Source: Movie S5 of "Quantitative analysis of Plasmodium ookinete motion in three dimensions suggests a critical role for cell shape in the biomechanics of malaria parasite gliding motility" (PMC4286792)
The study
The authors film ookinetes, the motile stage of the malaria parasite that forms in the mosquito midgut, track single cells in three dimensions, and describe their movement numerically in artificial gel (Matrigel) and in mosquito tissue.

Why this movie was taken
It accompanies the imaging in mosquito tissue, for comparison with the gel assay. Anopheles stephensi mosquitoes were fed blood infected with Plasmodium berghei constitutively expressing GFP (green); 18 h later midguts were dissected and imaged by line-scanning confocal microscopy. No drug or mutant is mentioned. Background fluorescence can come from the blood meal and from immature sexual or asexual parasites. Coloured lines are tracks from Imaris; the colour code is not explained. One panel with a grid; grid spacing is not given. The caption says 'Magnification of Movie S5', probably meaning Movie S4. The stated settings are one z-stack (40 µm deep, 2.5 µm steps) every 2 s; whether the file's 381 frames follow this interval is unsure. No clock or scale bar is visible.

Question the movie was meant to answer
How do ookinetes move, if at all, within an explanted mosquito midgut, and what paths do they take?

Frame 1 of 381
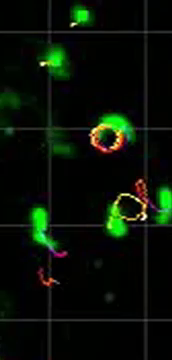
These are *Plasmodium berghei* ookinetes in an explanted *Anopheles* midgut, seen by their constitutive GFP; the mosquito epithelium is unlabelled, so the tissue confining them is invisible. Ookinetes develop from fertilised zygotes in the blood meal and, in an intact mosquito, must leave it and cross the gut wall to form oocysts. From other work, they glide without cilia or marked shape change: myosin A beneath the plasma membrane, attached to the inner membrane complex, is essential for gliding (PMC5663884), and secreted adhesins such as CTRP are thought to transmit the force to the surroundings. In Matrigel most motile wild-type ookinetes glide helically (PMC3402405). The movie asks whether tissue allows such paths.

At 18 h, several parasites are already elongated or crescent-shaped, as expected of ookinetes. One crescent bends along a tight, repeatedly overlaid ring track; a compact neighbour overlaps the edge of a wider loop, while others have short hooked tracks. The compact bodies with almost no track could be ookinetes seen end-on, stationary cells or immature stages, and the dim signal may be out-of-focus parasites or blood meal. The tracks are drawn in advance, their colour running with time over about ten minutes (as in the companion movie of the whole field), so they predict circling and restricted travel, but this frame alone shows no movement. A ring could also be a helix viewed along its axis.

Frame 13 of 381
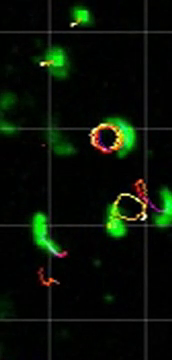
The ring-track ookinete is gliding, so its circling now shows in the cell itself: its crescent body slides clockwise, as viewed, from the upper to the right side of the ring, in small steady steps without reversing. It keeps much the same bend while changing heading, as expected if surface motors push a fairly stiff pellicle along its own curve; the cytoskeleton beneath (including subpellicular microtubules, known from other work) probably holds that shape. The body lies outside most of the drawn ring, over an arc that carries the earliest colours, so the later loops are probably displaced from this one. Part of one turn cannot yet separate a flat circle from a helix seen end-on.

The elongated ookinete below advances along its drawn path, its slender end extending while the opposite end draws in behind, suggesting gliding along its long axis. The parasite at the edge becomes more curved, perhaps by turning or rolling. The wide-loop neighbour and the compact bodies barely move, so motility differs between parasites sharing this explant.

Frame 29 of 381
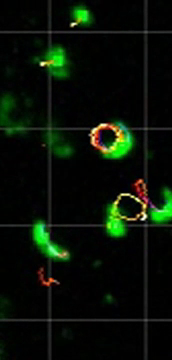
The ring-track ookinete keeps gliding the same way, so its motor and adhesion are working continuously rather than in bursts. Its crescent slides steadily clockwise from the right to the lower right of the ring, leaving its former place at the upper right. Since it makes little net progress, its adhesions probably release at the rear about as fast as new ones engage in front. This is still only a fraction of a turn, so a helix seen end-on remains possible.

The elongated ookinete also advances, more slowly: its lower end reaches the bend in its track while its upper end withdraws, and the body now forms a smoother arc. The edge parasite pushes its lower end inward along its track, which favours forward gliding over the turning or rolling I suggested earlier. A dim parasite opposite changes outline, perhaps by moving through depth. The wide-loop neighbour and compact bodies stay put, arguing against whole-tissue drift as the cause of these movements.

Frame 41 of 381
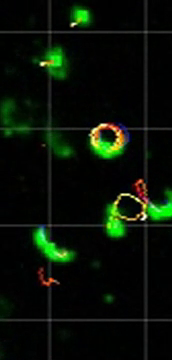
The ring-track ookinete keeps turning one way without a pause, its crescent sliding clockwise from the lower right to the bottom of the ring at nearly constant curvature and somewhat faster than before. As it leaves, it exposes an arc of track lying just outside the later loops, where its body had been. Since track colour runs with time, the loops shift slightly sideways between turns, as expected of a tilted or drifting helix, of a circle whose adhesions slip, or of tissue that slowly carries the whole orbit along; this view cannot decide.

The elongated ookinete glides around its bend: its leading end turns sideways while its trailing end withdraws, so the body curves more. The pellicle therefore probably yields somewhat, unless the cell is rolling a fixed curve into view. The edge parasite creeps farther inward along its track. The wide-loop neighbour remains still; the loop beside it carries only later colours, so whichever cell drew it has not yet arrived.

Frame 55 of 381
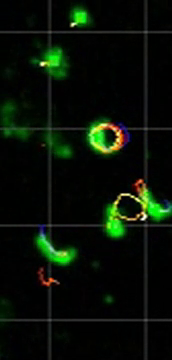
The ring-track ookinete keeps its one-way gliding, its crescent passing from the bottom to the left of the ring. It covers about 55 degrees in 14 frames, against roughly 75 in the preceding 12, so it is slowing without pausing, unless tilt distorts the view. On the left the body now lies just inside the later loops, whereas on the right it lay outside them. This supports a sideways shift of the whole orbit between turns, though slipping adhesion, a tilted helix and slow movement of the tissue itself all still fit.

The edge parasite changes course most clearly: after slow creeping, its leading end swings up along its track while its opposite arm withdraws, leaving the track's start bare. The body follows its tip, as gliding predicts; a local obstacle or a helical turn through depth could redirect it. The elongated ookinete also withdraws from its track's start, the part drawn in the earliest colours. The wide-loop neighbour and compact bodies remain still.

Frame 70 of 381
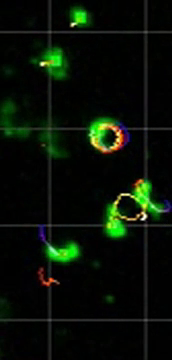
The edge parasite makes the clearest progress by gliding. Its leading end climbs to the far end of its drawn path while its rear leaves the hooked start, and the body straightens as it goes. The bulk of its GFP shifts into the front, leaving a thin, dim tail. Cytoplasm may be squeezed forward through a narrow gap, but the tail could equally be leaving focus, and with unlabelled epithelium I cannot tell which.

The elongated ookinete withdraws its trailing end along the track and turns its leading end upward, becoming a short hook. A relatively stiff pellicle should not shorten this much, so it is probably tilting into depth, as a helical turn would produce.

The ring-track ookinete continues clockwise from left to upper left, covering only about 35 degrees in 15 frames, so it slows further. Weaker drive, firmer adhesion or a tilted orbit could explain this. A dim parasite nearby fades, probably by moving out of focus. The wide-loop neighbour and compact bodies remain still.

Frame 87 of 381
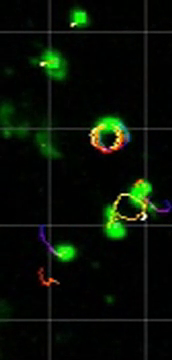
The elongated ookinete has probably turned its long axis into depth: its hook steadily shortens, and by now the cell is a compact, bright disc at its track's end. Loss of the crescent form is unlikely this fast, so this supports the tilt I proposed and fits a helical turn. If so, some compact bodies here could be ookinetes seen end-on.

The edge parasite draws its dim tail off the early track and gathers into a short, thick body, with its front in place. Rear withdrawal explains this better than focus alone, though the shortening suggests that it is also tilting or curling.

The ring-track ookinete creeps at first, then slides faster to the top, its leading end again overlapping the early arc. It has nearly completed its first turn in about 85 frames, a little over two minutes, so its speed varies without reversal. Its crescent stays long throughout, so it turns mostly in the viewing plane; a shallow helix remains possible. The wide-loop neighbour stays still.

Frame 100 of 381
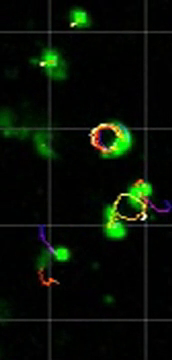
The ring-track ookinete starts a second lap in the same direction, now gliding about twice as fast. After a brief slow start its crescent sweeps from the top to the lower right in 13 frames, a sector that took more than 20 on the first lap. Comparing the same part of the orbit makes tilt a weak explanation, so the motor's drive or the turnover of adhesions has probably changed. The body again overlies the early outer arc, so any shift of the orbit is still small on this side.

The elongated ookinete contracts from a slightly oval disc to a smaller, rounder one. From the disc's near side a dim process grows down towards the start of a previously empty track. It joins the disc from its first appearance, so it is probably the same cell's front, which turned through depth and is now coming back down; a second parasite gliding up into the imaged depth is not excluded.

The edge parasite draws the last of its dim tail off the early track, but its front gains little. The wide-loop neighbour remains still.

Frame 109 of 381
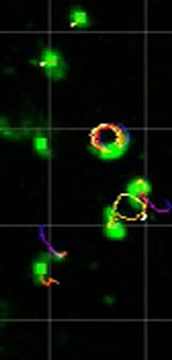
The elongated ookinete has probably come round a turn through depth, so its path and the dim neighbouring one belong to one cell. The dim curved body grows clearer, stretching from the old track's end down to the start of the next: the rear still lies where the disc was and fades there while the front advances. Much of the disc's brightness vanishes between two frames, and similarly sharp squares snap onto two dim parasites. No cell changes that fast, so these are probably Imaris tracking spots, and the disc's brightness is not evidence for an end-on ookinete. The heading has gone sideways, up and then down, as one counterclockwise helical turn would produce, but two adjacent parasites are not excluded.

The ring-track ookinete keeps gliding clockwise from lower right to bottom, more slowly than in its recent sweep, with its bend preserved, so the fast spell has eased without reversal. The edge parasite shifts slightly onto the last part of its track, so it had not fully stalled. The wide-loop neighbour stays still.

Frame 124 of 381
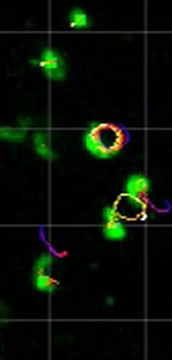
The elongated ookinete is most likely one cell still gliding, now onto the second of its two track segments. Its dim curved body withdraws its rear from the end of the old track while its front pushes down to the bend of the next and brightens there. This continuity favours the single-ookinete explanation over two adjacent parasites. The tracking probably broke when the cell dimmed during its turn, and the brightening suggests that its front is returning to better-imaged depth, though part of it is the tracking spot.

The ring-track ookinete continues its second clockwise lap, gliding at a moderate, fairly even pace along the bottom and up the left side. Its body now lies outside the loops there, whereas on the first lap it lay inside them. The orbit has therefore moved sideways by a fraction of its width. The compact bodies nearby have crept the same way by a similar amount, so the tissue or stage has probably carried the orbit along; helical drift or slipping adhesions are not needed.

The dim parasite to its left, freed of its tracking spot, appears elongated but barely moves. The wide-loop neighbour stays beside its loop.

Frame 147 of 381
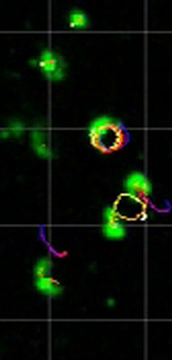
The ring-track ookinete keeps gliding clockwise and is close to finishing its second lap. Its rear withdraws from the bottom of the ring while its front passes from the upper left over the top. This quarter turn or so takes 23 frames, far slower than the sweep that began the lap, yet it never reverses. The visible crescent shortens and its rear thickens into the inside of the loops, so the cell is probably tilting somewhat into depth; this favours a shallow helix, though tighter curling is possible.

The elongated ookinete takes the bend of its second track: its front turns sideways along the drawn path while its upper end draws down, making a clear C shape. That is a second turn by the same cell, as intermittent or helical steering would give.

The edge parasite creeps over the top of a tight clockwise arc. Its lower-left limb withdraws and its bulk gathers at the crest while its front hardly advances, so its rear is catching up with a held front; tilting into depth could add to the shortening. A dim parasite far to the left shrinks from a streak to a spot, probably turning through depth. The wide-loop neighbour stays still.

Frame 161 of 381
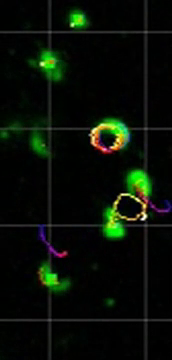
The ring-track ookinete completes its second lap and begins a third, still gliding clockwise without reversal. Its crescent slides over the top as its rear leaves the upper left, slowly at first, and late in the interval its front reaches down the right side along the early outer arc. From top to top, this lap took about 70 frames, just under two minutes, against roughly 85 or slightly more for the first, despite its slow end. The body, shortened and thick earlier, is again a long, thin crescent; a passing tilt explains this better than lasting tighter curling, and a shallow helix or a wobbling circle would both produce it.

The elongated ookinete glides out of its bend: its upper end withdraws, baring the start of the second track, while its dimmer front extends sideways past the track's end. The sharp bright square on its middle is probably a tracking spot, not a GFP change.

The edge parasite lengthens from round to oval as its front starts down the right side of its arc, after the rear had caught up. This looks like the held front letting go, though tilting back into view may add to it. The wide-loop neighbour stays still.

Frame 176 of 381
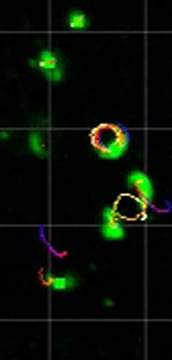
The ring-track ookinete continues its third lap with sustained gliding, its crescent sweeping clockwise from the upper right to the lower right and bottom in 15 frames. That roughly matches the fast start of lap two, and both follow slower travel over the top. Drive or adhesion may therefore vary with position on the orbit, perhaps because local contact differs, though a tilted path could mimic this. The body shortens and thickens towards the inside of the loops as it reaches the bottom, probably tilting into depth again.

The elongated ookinete completes its turn: its rear leaves the hooked track while its dim front edges onward, so the C straightens into a short rod. The bright square travels with it, as a tracking spot would.

The edge parasite changes from oval to a clear crescent. Its lower end pushes down the right side of its arc towards the wide loop while its upper end stays near the crest, so it is gliding clockwise again after its hold. Uncurling may contribute, but the front clearly gains ground. The wide-loop neighbour stays put.

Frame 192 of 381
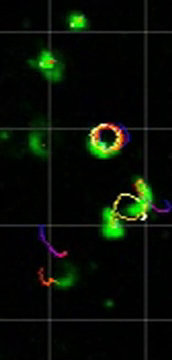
The edge parasite glides into the wide loop. Its lower end, dim at first, curves into the loop and brightens there while its upper end withdraws and thins, so the short crescent becomes a long hook. The heading follows from its slow turn over the crest: the end that climbed the old track has come round clockwise and now points down and inward. The cell has therefore turned through about half a circle, most likely with the same end leading, as expected of ookinetes, which glide apical end first; a reversal is not needed to explain it. Brightening at the front suggests that it is rising into better-imaged depth. The wide loop is this parasite's coming path; the still neighbour beside it has only its own tiny track.

The ring-track ookinete continues clockwise from lower right to lower left, more slowly than in its last sweep. The elongated ookinete loses its bright square, confirming a tracking spot, and its dim front curls upward as its rear edges off the track: another turn, near the limit of imaged depth.

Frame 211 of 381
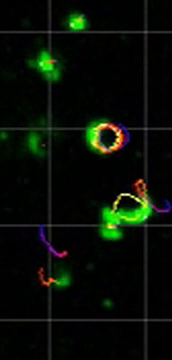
The edge parasite is now gliding around the wide loop, confirming that this path is its own. Its rear slides down out of the old hooked track, leaving it bare by the end, while its front pushes along the bottom of the loop. The long hook has become a smooth arc along the drawn path. Its tip reaches the still neighbour's outline, but different depths could make them overlap without touching. The neighbour's outline becomes notched without travelling, perhaps by curling or rolling.

The edge parasite turns clockwise, like the ring-track ookinete, whereas the elongated ookinete turned the other way. Shared body chirality could still produce both, if their helices head toward and away from the viewer.

The ring-track ookinete glides about a sixth of a turn, from lower left to left, and again lies outside the loops there, as expected if the slow creep of the surrounding tissue keeps carrying its orbit along. The elongated ookinete's dim upward curl shrinks to a short blob, probably by tilting or leaving the imaged depth.

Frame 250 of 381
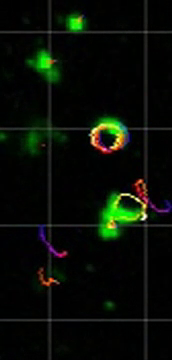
The edge parasite keeps gliding clockwise round the wide loop, but unevenly. It hardly advances for about 25 frames, its rear still on the right-hand bend; then its front climbs the left side while its rear leaves that bend bare. Its adhesions probably held before releasing, though movement through depth could hide progress. The front passes across the still neighbour without carrying it along, so the two are probably at different depths or only lightly in contact.

The ring-track ookinete finishes its third lap in roughly 80 frames. It again slows, short and thick, approaching the top, then lengthens toward the early arc on the upper right. Slow travel up the left side on all three laps strengthens the case for position-dependent gliding. A tilted circle would slow it on two opposite sides, so a local obstacle or stickier patch fits better.

The elongated ookinete's dim remnant fades almost completely at its track's end. It has probably left the imaged depth, since a faint spot nearby keeps its brightness and argues against general bleaching, though loss of its GFP is possible.

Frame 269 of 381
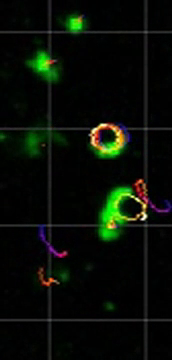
The edge parasite glides about a quarter turn clockwise, now without the long hold of the last interval. Its front climbs over the top of the wide loop while its rear withdraws from the bottom, leaving that stretch bare. The body keeps much the same arc, so steady rear release again matches front advance. The neighbour beneath stays in place as the body slides off it, which fits overlap in depth or weak contact.

The ring-track ookinete starts a fourth lap with a third fast sweep, passing from the top down the right side to the bottom in 19 frames. The recurrence strengthens the link between speed and position. On the right its bulk now lies inside the early arc it overlaid on lap two, so the orbit's shift shows on this side too. The still parasites around it have crept the same way by a similar amount, so passive tissue movement is enough to explain it.

Beside the elongated ookinete's last track, a faint compact spot returns. If it is the same cell, it probably left the imaged depth rather than losing its GFP.

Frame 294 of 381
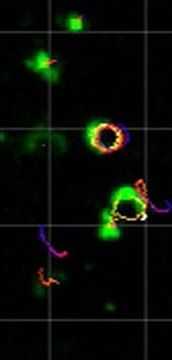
The edge parasite keeps gliding clockwise round the wide loop and finally clears its still neighbour. Its rear draws up the left side until a gap opens, leaving the neighbour in place, so their overlap involved little mechanical coupling. The parasite's bulk gathers over the top while a dimmer, thin end appears down the right side, late in the interval. That end is probably the front dipping out of the best-imaged depth; the compact, thick bulk also suggests tilting, as on a helical path, though bending in one plane is possible.

The ring-track ookinete glides from the bottom to the upper left in 25 frames, again slower than its preceding sweep down the right. It still lies outside the loops on the left, so its displaced orbit persists.

The dim parasite farther left changes from a patch and streak into a faint arch, perhaps an ookinete bending into view. Near the elongated ookinete's last track, the returned spot fades as dim signal appears on the opposite side; this could be the same cell turning at the limit of imaged depth, but its identity is uncertain.

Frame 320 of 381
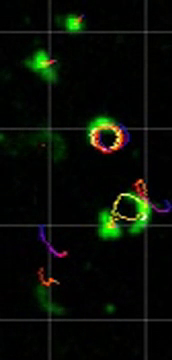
The edge parasite glides from the top of the wide loop down its right side, slowly at first and then more freely. Its compact bulk thins back into a long crescent as the rear bares the top, and the dim leading end brightens. That supports a passing tilt through depth over lasting contraction. Its front now curves beneath the loop, outside the path it took along the bottom by more than the still neighbour has crept, so this orbit is itself shifting, as a drifting helix or slipping adhesions would allow.

Near the elongated ookinete's last track, a dim patch moves downward and lengthens into a crescent that sweeps along the bottom. This is probably the same cell back in imaged depth, still gliding, and turning counterclockwise as before; GFP loss now looks unlikely, though a different parasite is possible.

The ring-track ookinete creeps from upper left towards the top, short and thick, slowing on this side for a fourth time. The dim arch farther left loses its left limb while its right limb extends downward, perhaps by clockwise gliding.

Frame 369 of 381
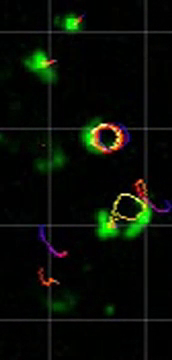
The ring-track ookinete completes its fourth lap in nearly 90 frames, about two and a quarter minutes, and starts a fifth with another fast sweep, crossing from the top down the right side to the bottom in under 30 frames before slowing up the left. Its motor is therefore still working without reversal. On the right the bright body now lies inside all the drawn loops, yet on the left it stays outside them, so the orbit has moved farther the same way. The compact parasites have crept with it, so the explant or stage is probably carrying the circle along; nothing here requires slip or a helix.

The dim arch farther left empties its top and slides down its right side, then curls back along the bottom, which supports my tentative reading of clockwise gliding. The crescent probably belonging to the elongated ookinete withdraws its upper left limb while a faint front turns up on the right, so it keeps turning counterclockwise.

The edge parasite nearly stalls: its rear draws down while its front gains little and its body straightens, perhaps held by adhesion or blocked. The still neighbour stays beside its loop.

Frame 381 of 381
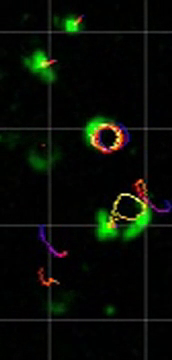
The ring-track ookinete is still gliding clockwise as the movie ends, partway through its fifth lap. Its rear leaves the lower left while its front extends over the upper left, about a seventh of a turn in 12 frames and roughly half the pace of its last sweep. It has slowed on this side before, so speed still follows position on the orbit, and its motor shows no sign of running down.

The dim parasite farther left continues clockwise too: its right limb fades while its bulk gathers at the lower left and begins to curl up. The edge parasite gains very little, its rear only edging down, so its near-stall persists. The crescent probably belonging to the elongated ookinete dims, perhaps by leaving the imaged depth again. The still neighbour stays put.

Ookinetes in this explant can therefore move, mostly on tight curves with little net travel, while the tissue creeps slowly beneath them. In another *Anopheles* species, ookinetes often spin in circles on the luminal surface of the midgut (PMC7471008), so surface contact may hold them there too. Whether that, tissue confinement or a shallow helix is responsible is not settled by this view.

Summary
*Plasmodium* ookinetes in this explant glide by following a leading end along curved paths while the rear withdraws. Other work attributes this to myosin A beneath the plasma membrane, acting through actin and secreted adhesins. The movie spans about ten minutes (roughly 1.6 s per frame, matched to the clock of the companion whole-field movie). The ring-track ookinete circled clockwise without visible reversal, passing the top near frames 89, 156, 237 and 324 and starting a fifth lap; each lap took about two minutes. From lap two on it was fast from the top or upper right down the right side, and on every lap it was slow up the left side or towards the top. The edge parasite moved inward, crept over a tight clockwise arc between about frames 100 and 176, then glided round the wide loop until it nearly stalled again after about frame 320. The elongated ookinete turned counterclockwise, faded by frame 250, and a dim crescent that is probably the same cell reappeared by frame 300, still turning that way. A dim fourth parasite turned clockwise late on.

The compact bodies and still neighbour crept slowly left, by about 1.5 to 3 µm, together with others across this part of the tissue. The ring orbit moved the same way by about 2 µm, so its shift is probably passive and is not good evidence for slipping adhesions or a helix.

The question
Largely answered. Some ookinetes clearly move in the explanted midgut. Frames 1, 70, 147 and 250 show the ring-track cell at different points of its repeated orbit; frames 1, 70 and 147 show the elongated cell advancing and turning; frames 147, 211, 269 and 320 show the edge parasite taking up and rounding the wide loop. Paths are mostly tight arcs or loops with little net travel, and the compact parasites show only drift. The ring-track cell's centre moved at very roughly 7 to 8 µm per minute in projection, close to the 6.8 µm per minute reported for wild type in Matrigel (PMC3402405). The view does not settle whether circles are flat or shallow helices, nor whether cells lie in epithelium, on its surface or in blood meal. In *An. gambiae*, ookinetes often spin in circles on the luminal surface (PMC7471008), which could be what happens here. No gel comparison is shown in this movie.

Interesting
1. The ring-track ookinete has one slow stretch per lap, on or after the left side. A constant-speed circle seen tilted would slow twice per lap, so a local obstacle or adhesive patch is more likely. The pattern is fairly sure, the cause is not. Three-dimensional speeds along the orbit, with labelled epithelium, would separate these.

2. While the edge parasite turned over the crest of its arc, its rear moved up for about 45 frames (70 s) behind a front that hardly advanced; then the front went on. A front held by adhesion or an obstacle could do this, or the cell may have tilted into depth. The order is fairly sure, the cause is not. A fluorescent apical marker followed in side views would tell.

3. The elongated ookinete turns counterclockwise, but the ring-track, edge and dim fourth cells turn clockwise. One shared body chirality could give both if cells face opposite ways in depth; surface contact might instead set direction. The directions are clear for the three bright cells, the interpretation is a guess from few cells. Measuring handedness in drift-corrected three-dimensional tracks of many cells would test it.

